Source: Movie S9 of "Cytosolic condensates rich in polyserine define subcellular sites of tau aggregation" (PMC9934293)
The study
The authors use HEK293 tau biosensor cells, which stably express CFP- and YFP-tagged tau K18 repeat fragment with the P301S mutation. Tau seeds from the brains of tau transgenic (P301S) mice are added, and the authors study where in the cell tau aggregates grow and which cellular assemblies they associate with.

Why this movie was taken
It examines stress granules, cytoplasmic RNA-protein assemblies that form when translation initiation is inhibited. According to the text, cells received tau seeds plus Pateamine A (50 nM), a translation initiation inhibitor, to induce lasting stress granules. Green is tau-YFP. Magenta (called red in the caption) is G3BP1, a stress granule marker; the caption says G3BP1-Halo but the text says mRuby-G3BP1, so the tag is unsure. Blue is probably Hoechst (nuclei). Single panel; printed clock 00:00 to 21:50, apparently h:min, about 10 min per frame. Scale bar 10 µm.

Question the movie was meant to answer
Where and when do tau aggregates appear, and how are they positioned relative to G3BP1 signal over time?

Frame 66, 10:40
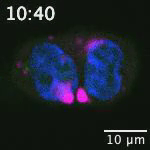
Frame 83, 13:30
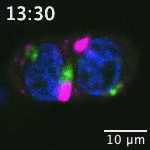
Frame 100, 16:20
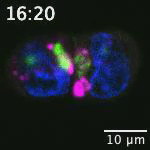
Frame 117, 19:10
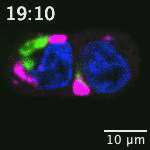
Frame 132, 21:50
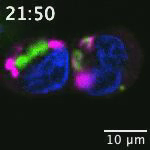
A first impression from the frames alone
The two tau-G3BP1 arrangements differ from first appearance: the right side is mixed early, the left is end-capped. Seen: the earliest cleft tau on the right (11:40 granule tip, 12:10 streak at the top of the cleft) is a tan blend of tau-YFP and weak G3BP1. The left deposit is almost pure tau sharply abutting G3BP1 at 13:30-14:40. From 15:20 to 17:50 the right-side tau is a coarse, reticulated mix of tau and dim G3BP1, while a compact bright G3BP1 body just below it holds little tau. Mixed patches are visible again at 21:00-21:50. Inference: two kinds of tau-RNP assembly may form, one excluding G3BP1 and one holding it at low density, and the difference is set at nucleation and not by ageing. Different seed conformers, different starting sites (granule-poor RNP, aggresome-like or lysosomal region) or different cells could cause this. Blur of small bodies within one pixel depth is the main alternative.

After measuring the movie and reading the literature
One tau cluster carries more stress-granule signal
In one of two neighbouring cells, a dim, patchy tau deposit carries more stress-granule protein signal than the solid tau rod next door at equal tau brightness, but most of the extra signal does not follow the tau itself and both deposits change their arrangement, so two kinds of tau assembly fixed at birth are not shown.

What fails first: the proposed classes, set at nucleation, are not supported. The early frames cannot tell a blend from pure tau, from 81 to 93 the right deposit is no redder than its surroundings beyond crosstalk, overlap comes and goes, and the other G3BP1 movie shows no mixed deposit (0 of 1).

What stands: two adjacent cells, one tau deposit each at the cleft. The first reader saw a tan, patchy deposit on the right and a green, magenta-capped rod on the left. That contrast is visible, though hue exaggerates it. Colour is stored in 0.47 µm blocks, right tau is about half as bright, some tau signal appears in red, and the cleft has raised G3BP1 background before tau arrives. Dim pure tau there would look tan.

At equal tau brightness, away from bright granules, the right-cleft deposit is still redder than the left rod in 46 of 46 comparable frames, by a median of 22 grey levels. These are repeated frames of one pair. After crosstalk and local background it is positive in 41 of 49 frames, against 10 of 60 for the rod. The right cell's peripheral tau is intermediate, so part of the difference may be cell-wide.

Does the extra red belong to the tau assembly? Using real rod pixels matched for brightness and noise, I added red in proportion to tau, enough to give the surplus. In both late windows the right cluster falls well short of that and lies near pure tau plus an offset, with a slope slightly above pure at 94-107. So most of the late surplus does not follow tau. Small G3BP1 bodies nearby, depth haze, or a network with constant G3BP1 would all give this, and the movie cannot separate them.

Both arrangements change. The left goes from no overlap with bright G3BP1 to 31% and back to 2%. Right-cleft tau goes from separate, to wholly on a granule at frame 77, to separate, to patchy, to partly on a granule at 115-117, with gaps out of plane. In S10 a clean deposit becomes 46% overlapped late.

The source paper reports mostly independent formation with transient docking, and plots modest average G3BP1 enrichment. Fig. S4C shows this very pair without remarking on the right cluster. Differing association of tau inclusions with granule proteins is known from seeded neurons.

My reading: a loose tau cluster among small G3BP1 bodies, about 55%; depth haze, about 20%; a distinct mixed assembly, about 15%. Cause and mechanism are untested.

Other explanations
1) A distinct tau-RNP assembly holding dilute G3BP1, set at nucleation: about 15%. For: redder in 46 of 46 frames, including 6 of 6 early; a network holding constant G3BP1 regardless of tau amount would give the same offset and is not excluded. Against: near-pure early right spots, no surplus over ring in 81-93, overlap comes and goes, identity lost when tau leaves the plane (0-2 tau bins at 81-87). Needed and not possible here: z-stacks, raw channels, many cells.
2) Depth blur of granules above or below as the whole cause: about 20%. For: an offset is what haze gives; granules move; ring raised to 33-39. Against: after ring correction, above zero in 41 of 49 frames.
3) Crosstalk plus dim tau only: about 3%. Explains much of the hue and the left rod's red, not the surplus at equal T.
4) Cell-wide difference: about 4% as the whole cause, likely a small contributor: the right periphery (43-46) sits between the left deposits and the right cleft.
5) Broad-spectrum material such as lysosome autofluorescence: about 3%; untestable.
Ageing: left and S10 deposits gain overlap with time, but the right surplus is present early, so ageing alone does not explain it.

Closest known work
Nearest: PMC9934293 (source, passages and Fig. S4 opened): same cells; docking, limited overlap and mean G3BP1 enrichment reported. Left as new: only the per-deposit difference at equal tau brightness in one pair.
PMC7554625 (opened): oligomer- and fibril-seeded tau inclusions in neurons differ in size and in co-localization with TIA1, PABP and eIF3η (stronger for oligomers). Same idea of granule-rich and granule-poor tau classes; differs in full-length tau, neurons, purified seed types, fixed cells and markers.
PMC12934672 (passages opened, preprint): HEK biosensor cytoplasmic, perinuclear and nuclear tau assemblies with different dynamics; passages returned no G3BP1 arrangement.
PMC6377165 (abstract only): RBPs such as TIA1 co-localize with tau pathology.
PMC3402380 (not in the open collection): title contrasts TIA-1 and G3BP in tauopathies; content not checked.

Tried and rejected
Raw R/T as a mixing index: rejected, it rises whenever tau is dim and colour is stored at 2 px. First component averages suggested equal absolute red on both sides; brightness-matched comparison overturned that. My own first argument, that low red-tau correlation shows interleaving: withdrawn after brightness-matched resampling gave similar r for pure tau; only the exclusion of strong tau-proportional mixing in the two late windows stands. "By site, not by cell": weakened, since the right periphery is intermediate. Lateral blur from bright granules: not supported by distance cuts. Cluster-ring correlation: -0.2 to 0.8, uninformative. Continuous tracking of the right cluster: not possible. Repeated frames only at the ends (2-3, 132-133).

